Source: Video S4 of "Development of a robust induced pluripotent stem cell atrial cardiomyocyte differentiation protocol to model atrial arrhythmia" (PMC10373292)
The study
The authors compare ways of differentiating human induced pluripotent stem cells into atrial cardiomyocytes, varying retinoic acid timing and growth factor dose, measure their electrical properties, and test the monolayers as a model for atrial arrhythmia.

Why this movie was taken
It is part of the burst-pacing test. Atrial monolayers in 6-well format were paced at 10 Hz for 30 s. Calcium transients were imaged optically (Cal 520 AM dye, 10× objective, 512 × 512 pixels, 5 ms resolution per the methods), then normalised, filtered and converted by Hilbert transform into a phase map. Colour shows the instantaneous phase of the calcium cycle at each pixel, not raw brightness; no colour key is visible. White stars with 'PS:number' mark phase singularities detected by software, numbered by the program. Single panel; axis numbers appear to be pixels. No clock or physical scale bar; playback speed and the timing relative to pacing are not stated. The iPSC line is not stated.

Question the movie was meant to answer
How does activity spread across the monolayer after burst pacing, and how do any marked phase singularities behave over time?

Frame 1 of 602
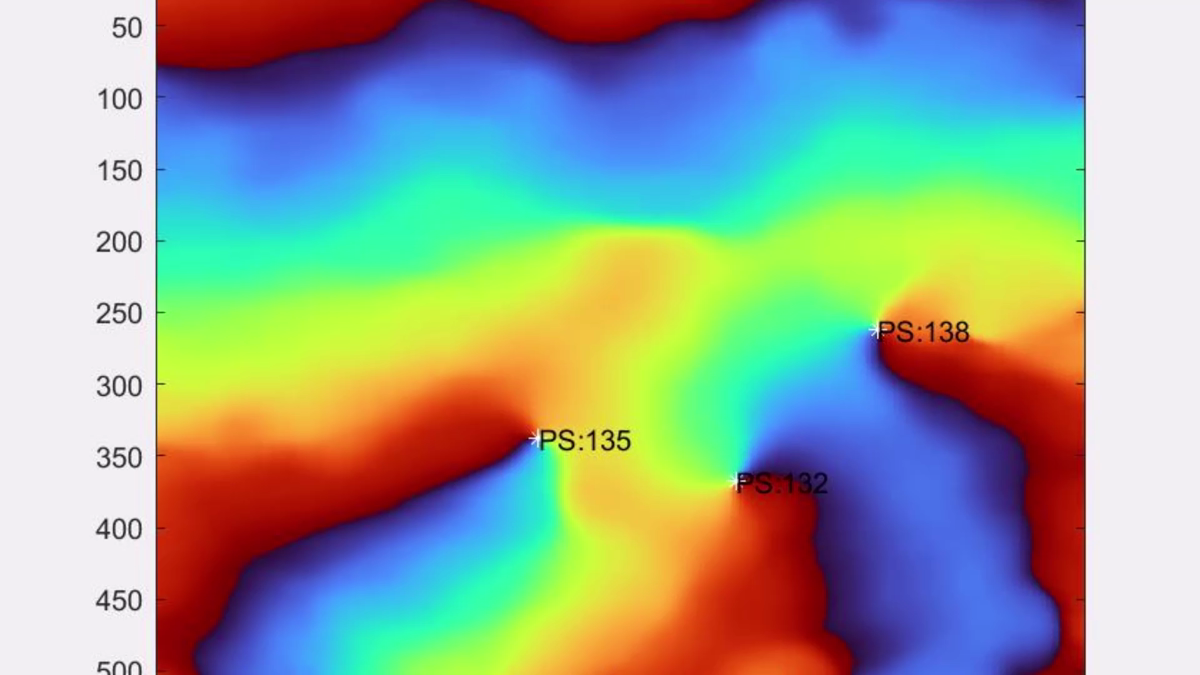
This is a sheet of human iPSC-derived atrial cardiomyocytes, each able to fire an action potential and pass it to its neighbours, largely through gap junctions. Depolarisation opens L-type calcium channels, the entering calcium triggers release from the sarcoplasmic reticulum, and SERCA and sodium-calcium exchange then clear it. Cal 520 follows that cycle, and the map gives each site's position within it. Normally a wave crosses once and dies out, because the cells behind it are refractory. Burst pacing at 10 Hz tests whether this order can break: if a wave meets unrecovered cells and splits, its free end can curl into re-entry.

The sheet is already in a disorganised state. Across its upper part, phase changes in broad, roughly parallel bands, as in an orderly wave, but lower down the bands converge on three marked singularities, where cells at every stage of the cycle lie side by side. Phase runs in the same rotational order around PS:135 and PS:132 and in the opposite order around PS:138, so PS:132 and PS:138 could be a counter-rotating pair from one wavebreak. That is a guess: one frame shows neither direction of travel nor whether any site sustains rotation, and software can mark conduction block as a singularity.

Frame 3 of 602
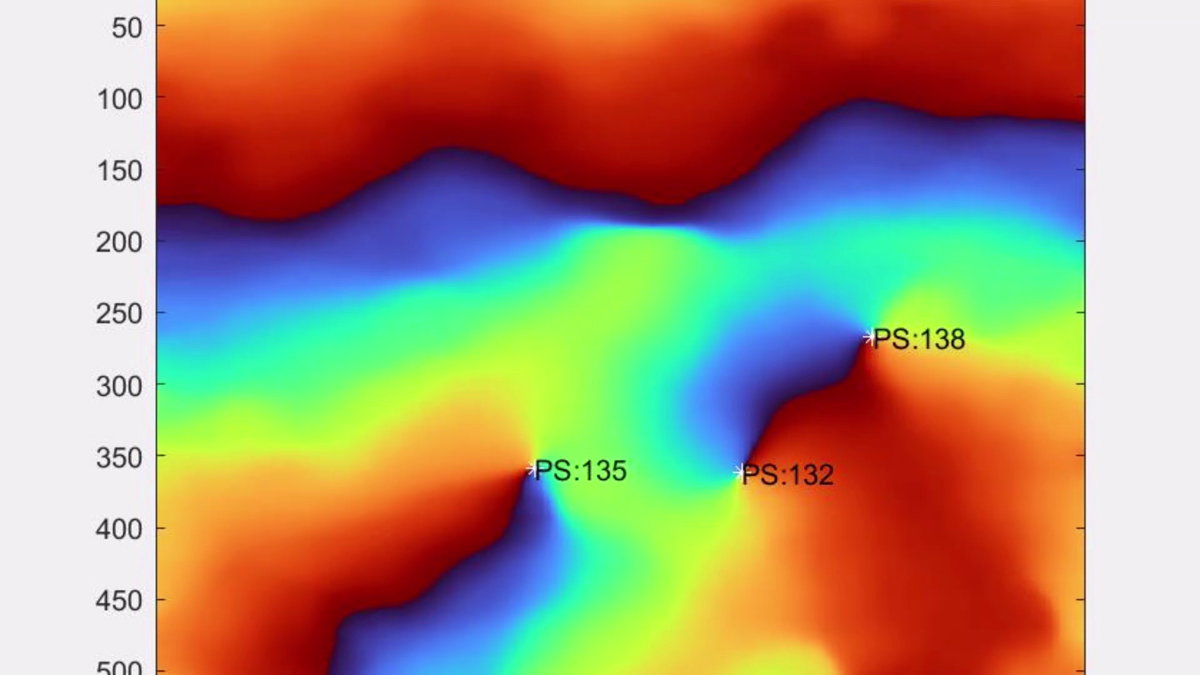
The sheet now shows direction, and the lower right behaves like figure-of-eight re-entry. In the first frame, two arms of the wave flanked a corridor below PS:132 and PS:138, where cells were still late in the previous cycle and not yet reached. Those arms have since advanced into the corridor and merged, and a single front now spans the gap between the two singularities, heading up and to the left. The front pivots counterclockwise around PS:132 and clockwise around PS:138, which strengthens the guess that they are a counter-rotating pair. Around PS:135 the arm also swings counterclockwise, while its pivot drifts down slightly.

Meanwhile, the broad wave sweeps down from the upper edge, advancing farther on the left than on the right. A steep phase step in the upper centre stays in place as the wave reaches it, probably marking slow conduction or local block. All three turns are only partial, so sustained rotation is not yet shown.

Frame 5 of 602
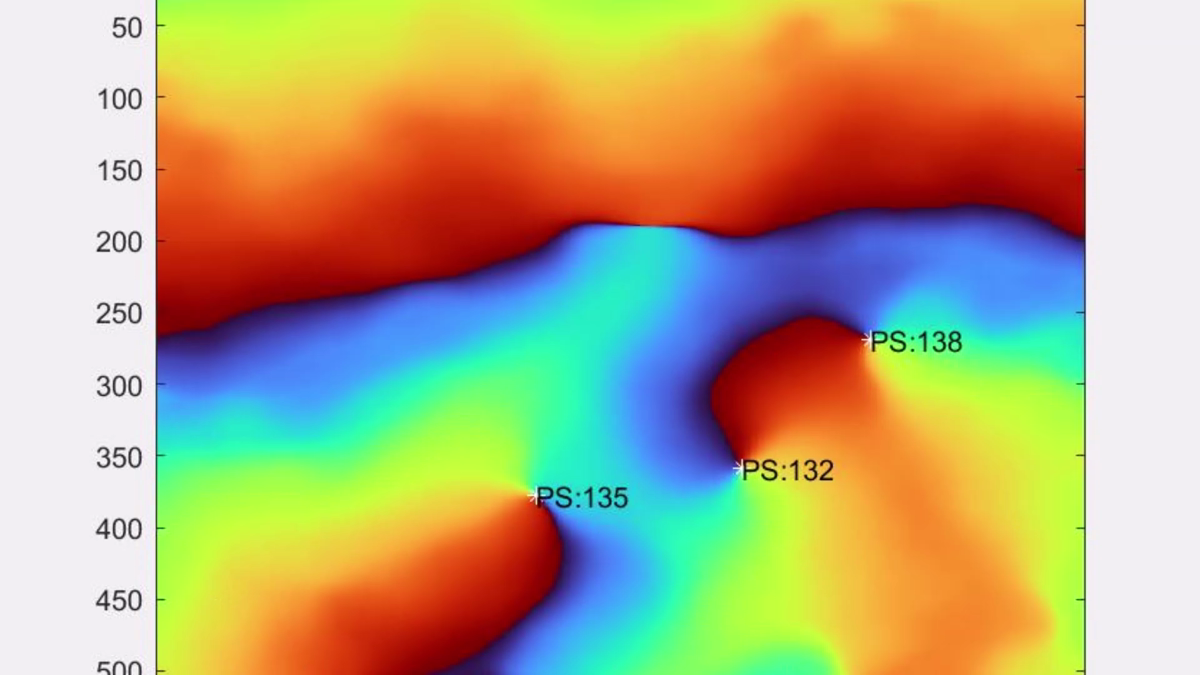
The re-entrant wave and the broad wave are now closing on each other, leaving a narrowing band of cells between them that neither has yet reached. The front between PS:132 and PS:138 bulges up and to the left while its two ends keep pivoting in opposite senses around nearly stationary tips. This fits a figure-of-eight circuit with stable or anchored cores, though neither turn is complete. If the fronts meet, they should annihilate, because each would run into the other's refractory cells.

The broad wave has swept well down on both flanks, but in the upper centre it stops at the steep phase step. This strengthens the case for local block or marked delay there. Cells just beyond the step still advance in phase, so they are cycling late and are not silent; weak coupling is one possible cause.

PS:135 keeps drifting downward as its arm swings counterclockwise, so this rotor's tip is meandering more than the other two.

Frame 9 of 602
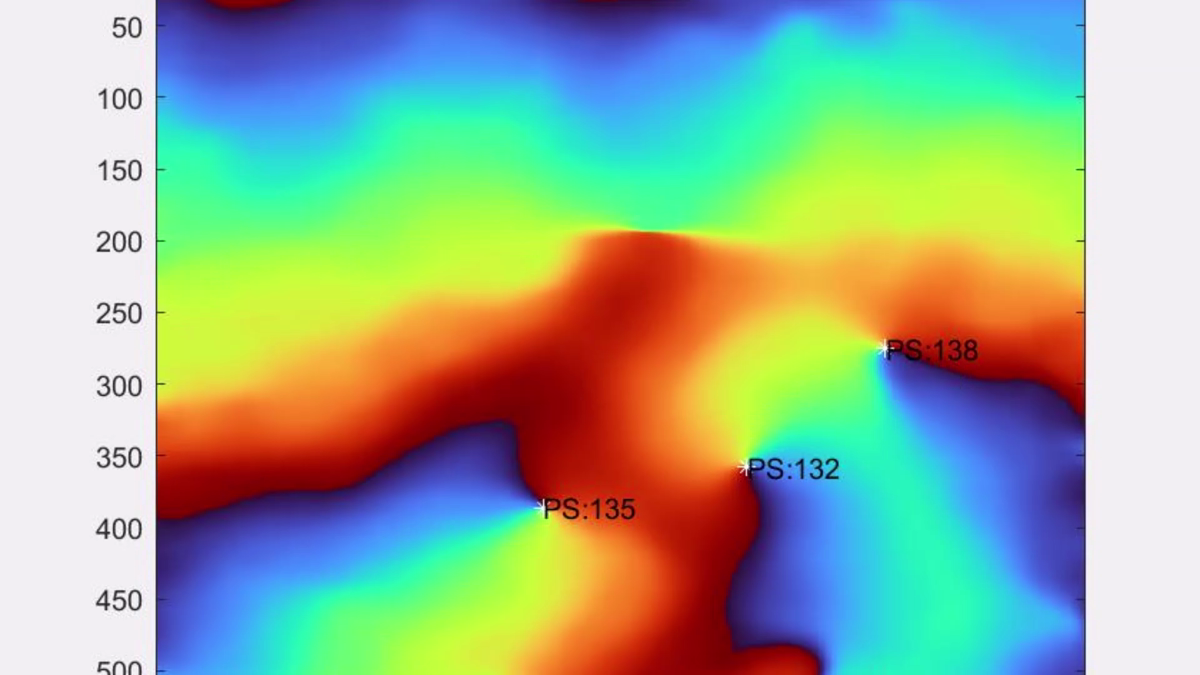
The converging fronts have now met and fused, filling the band of cells between them and leaving no wave there. This supports the predicted annihilation, since each front met cells the other had just made refractory. Only free edges survive: the broad wave's left side has joined the PS:135 arm and sweeps down and left, while the arms of PS:132 and PS:138 again flank a corridor they have not yet reached, much as in the first frame. The pair has therefore nearly completed one turn in the same opposite directions, a stronger case for figure-of-eight re-entry, though repeated turns are still needed.

Cells just below the steep step fired late, as fronts closed in from both sides instead of crossing it, which favours local block. Two markers, PS:158 and PS:159, appeared briefly at its ends and vanished, so they were probably block-related and not rotors. All three tips now shift only a little; since the first frame PS:135 has strayed about three times as far as either PS:132 or PS:138, so the pair holds its place better. The next front is entering from the upper edge, from an unseen source.

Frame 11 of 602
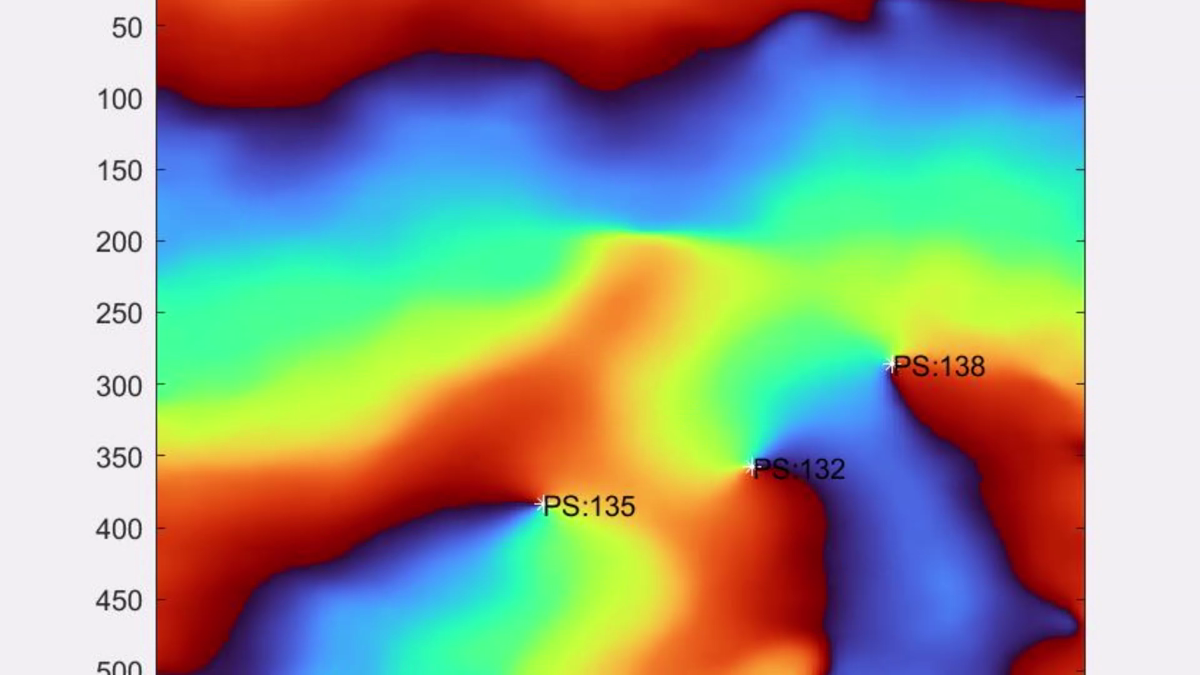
All three re-entrant arms keep turning in their established directions, so the second loop of the figure-of-eight is being set up. The arms of PS:132 and PS:138 have swung in from opposite sides, squeezing the corridor of late-phase, probably recovering cells between them. In the opening frames, arms like these merged into a front that passed between the two tips; a repeat would be the first good evidence of sustained re-entry.

PS:135's tip barely moves while its arm swings from upward to leftward and sweeps the lower left, so its earlier downward drift has paused. PS:138 now moves most, edging slightly closer to PS:132. Opposite rotors that come too close can cancel, but this pair remains well separated.

No front emerges from the collision zone as its cells move on through the cycle, which supports annihilation. The next broad wave enters from the upper edge, farther ahead on the left, while the fixed phase step persists below it, consistent with a lasting local conduction delay or block.

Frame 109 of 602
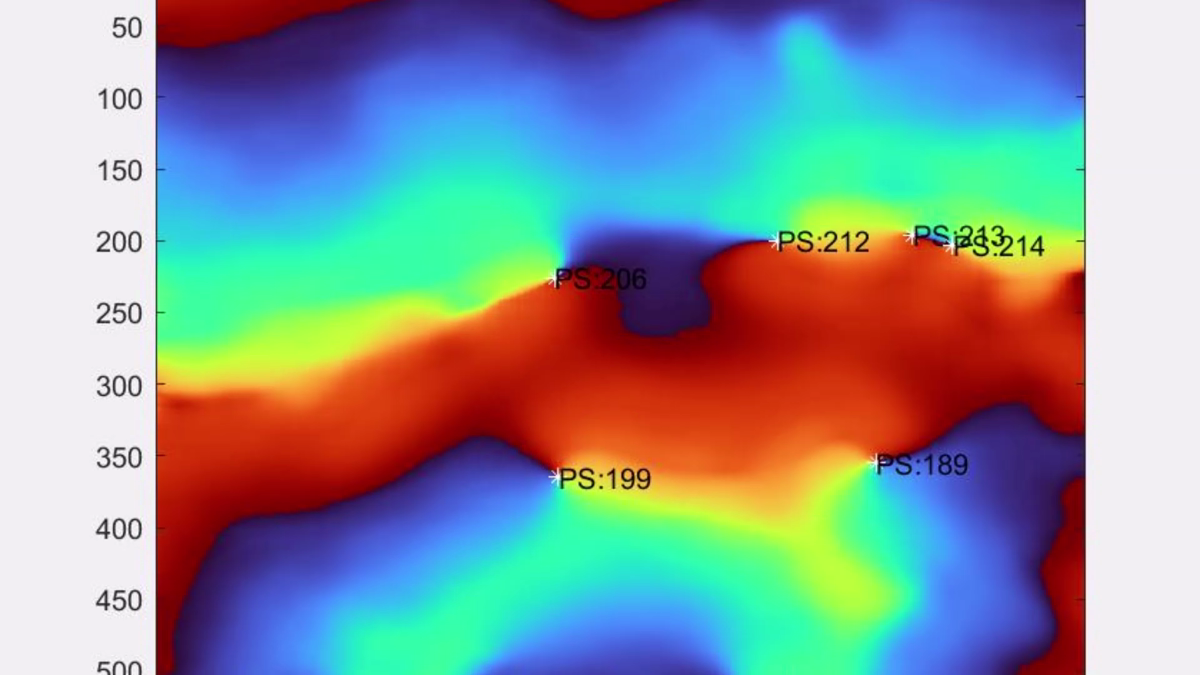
Re-entry has persisted for about ten cycles, but its rotors have been replaced. PS:135 drifted out through the lower edge. PS:132 moved up until it lay beside PS:161, a clockwise tip from the upper-centre step, and both vanished by frame 47, as opposite rotors do when they cancel. A new pair then separated around the ends of the step: PS:199 on the left turns counterclockwise and PS:189 on the right clockwise, both drifting downward. Each makes nearly a full turn in the latest cycle, so one broad front climbs between them. The wave that enters the central corridor from the lower edge ahead of their arms comes from where an older pair, PS:187 and PS:168, has just drifted out, so it is probably their remaining circuit.

The steep step has not moved, and cells beneath it are again activated last, enclosed by descending and ascending fronts. In the companion calcium recording of this same field (Video S2), the step lies on a curved patch whose calcium signal swings about half as much as its neighbours', so it is probably a gap or a patch of poorly responding cells that waves must go around. PS:206 and PS:212–214 have just formed near it and along the collision line; whether they mark block or young rotors is not yet clear.

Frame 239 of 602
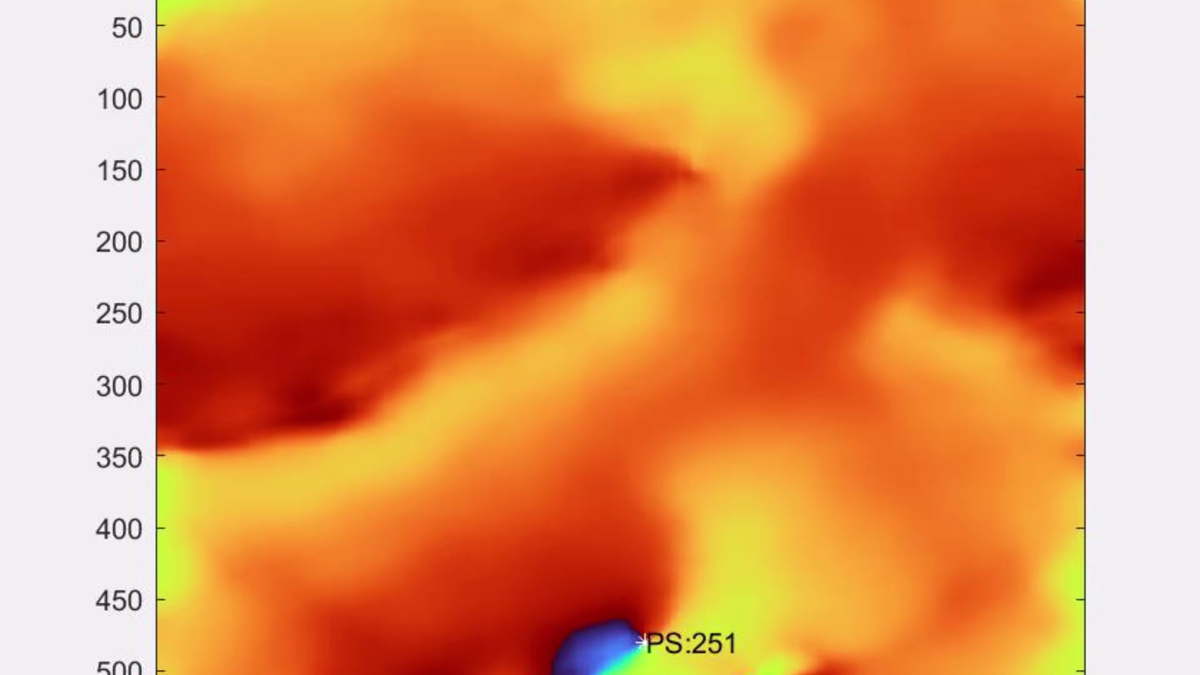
Re-entry is still running, although the map makes the sheet look nearly uniform. Rotor replacement went on through this interval: PS:199 and later PS:206 drifted down and out through the lower edge. PS:251, seen at the left end of the upper-centre gap near frame 189, has turned counterclockwise while descending, and is now the only marker left, close to the lower edge.

Over the last few frames most of the sheet fell into a narrow phase range and the other markers vanished. The companion calcium recording, which runs to about frame 237, contradicts a real synchrony. At that moment, sharp fronts still separate freshly activated cells from recovering ones, and the signal swings as widely as before. In the left half, a front crosses the oblique line where the map shows a stalled edge, at the same pace as in the previous beat. The cells there were therefore not blocked, and the sheet was not at rest.

The uniform look is best explained as a lapse in the phase estimate, probably because the slow baseline shifted under the calcium oscillation. Similar lapses occurred near frames 31 and 111, and the calcium waves carried on through both. Loss of markers here does not mean loss of rotors.

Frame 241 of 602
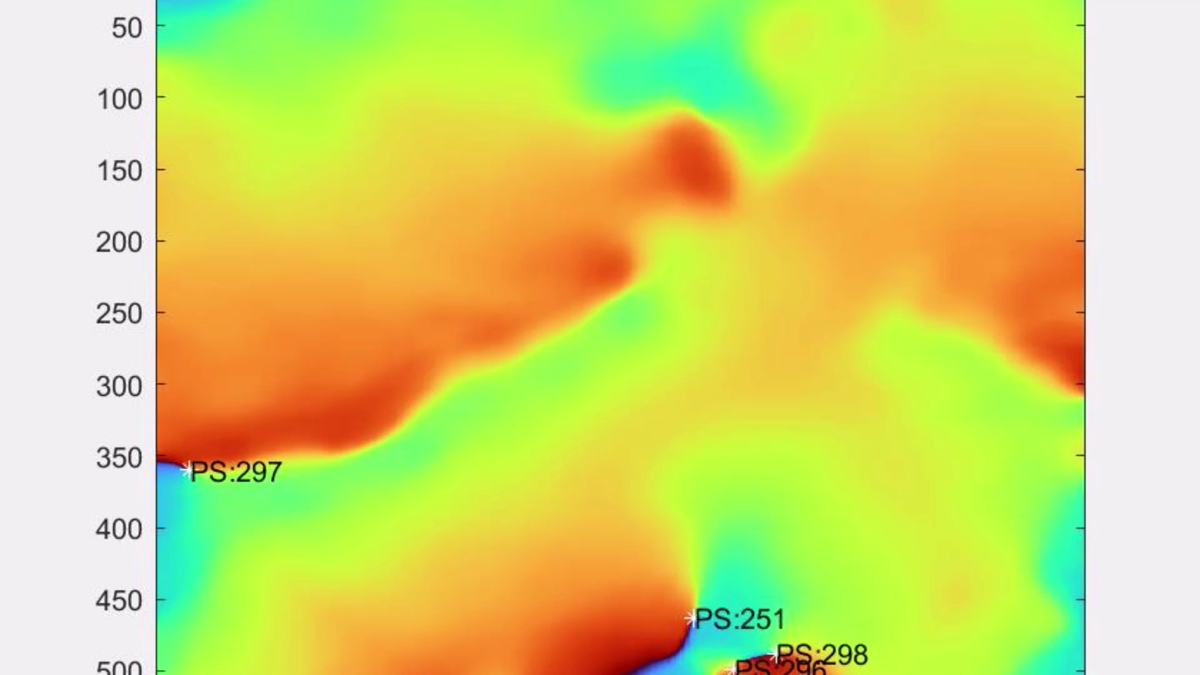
The map still shows most of the sheet within a narrow range of phase, but this should not be read as cells firing or recovering together. Calcium fronts were crossing the field a few frames earlier, and cells cannot fall into step that fast by conduction alone. Phase has advanced by about 66° over these two frames, close to its usual rate, so the cycle probably continues at its normal rhythm beneath a poor phase estimate.

The oblique edge on the left has barely crept forward, and PS:297 has appeared at its left end. Because a calcium front had just passed through this line, the edge and its marker probably belong to the same lapse and not to conduction block. A small patch just above the upper-centre gap has shifted to an earlier phase than its neighbours; late activation there or an unreliable phase could both explain it.

The lower edge gives the clearest sign of real activity. PS:251 has edged back up and to the right, and PS:296 and PS:298 flank a newly turned-over patch beside it. This fits a rotor that is still turning there.

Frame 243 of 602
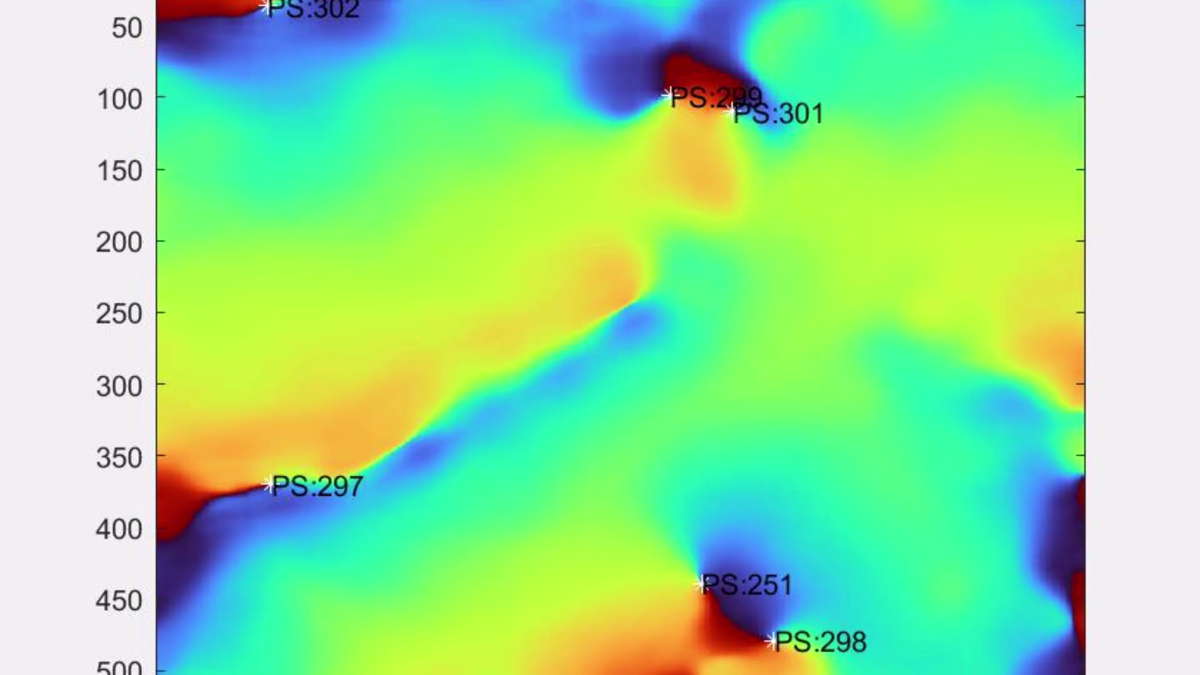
Phases across the sheet are spreading apart again, so the map is probably recovering from its lapse, not the cells from silence. Most cells advanced by about 68°, an ordinary step. Re-entry is plainest at the bottom: PS:251 has swung its front counterclockwise from its lower left to its lower right and moved up from the lower edge. With PS:298 turning the opposite way, it frames a short front heading up and to the right into cells near the end of their cycle. A counterclockwise rotor has therefore most likely survived throughout.

Turnover has also begun at the upper-left, left and right edges, possibly as waves entering from outside. Cells along the lower side of the oblique line are now later in the cycle than those above it, and PS:297 has slid inward along the line. Since calcium crossed here normally a few frames ago, this need not mean that a block is giving way.

Above the upper-centre gap, a patch has turned over between PS:299 (counterclockwise) and PS:301 (clockwise). These could be a newborn pair at the gap, where tips have formed before, or a leftover of the unreliable phase.

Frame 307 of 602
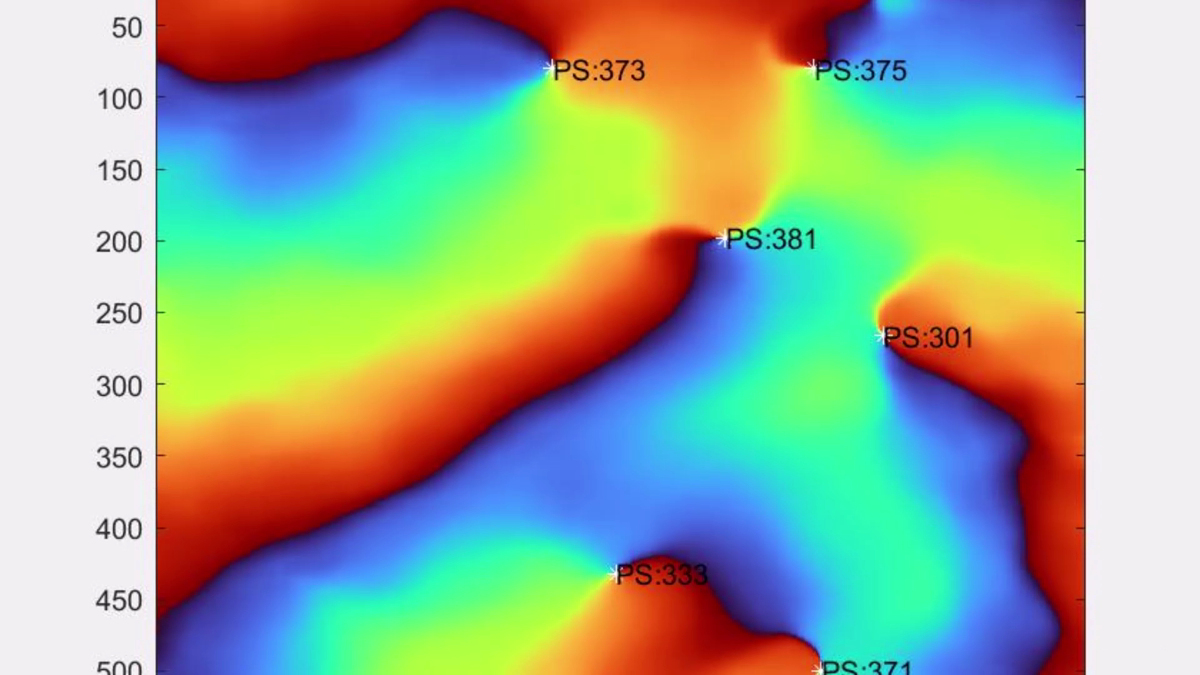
Organised re-entry is plain again, and the rotors now carrying it arose around the upper-centre gap. PS:299 slid down the left side of the gap and, after another brief lapse of phase near frames 265–269, continued at the same site as PS:333. PS:301 travelled down the right flank. PS:251 meanwhile drifted out through the lower edge. Over the latest cycle, PS:333 makes a full counterclockwise turn and PS:301 a full clockwise one, while both drift downward. Their arms merge in the tissue between them, and a front escapes upward past the right side of the gap.

The oblique line on the left now carries a front every cycle. Phase changes somewhat more steeply across it than in the tissue above, so it may be a strip of modestly slower conduction, not a scar-like block. The gap itself still disrupts conduction. The patch above it is activated late, from both flanks, and then upward between PS:373 (counterclockwise) and PS:375 (clockwise). This delay may give cells above time to recover and be re-excited, making the patch a slow corridor for a second figure-of-eight. That could help supply the descending broad wave, although entry from outside the field remains possible.

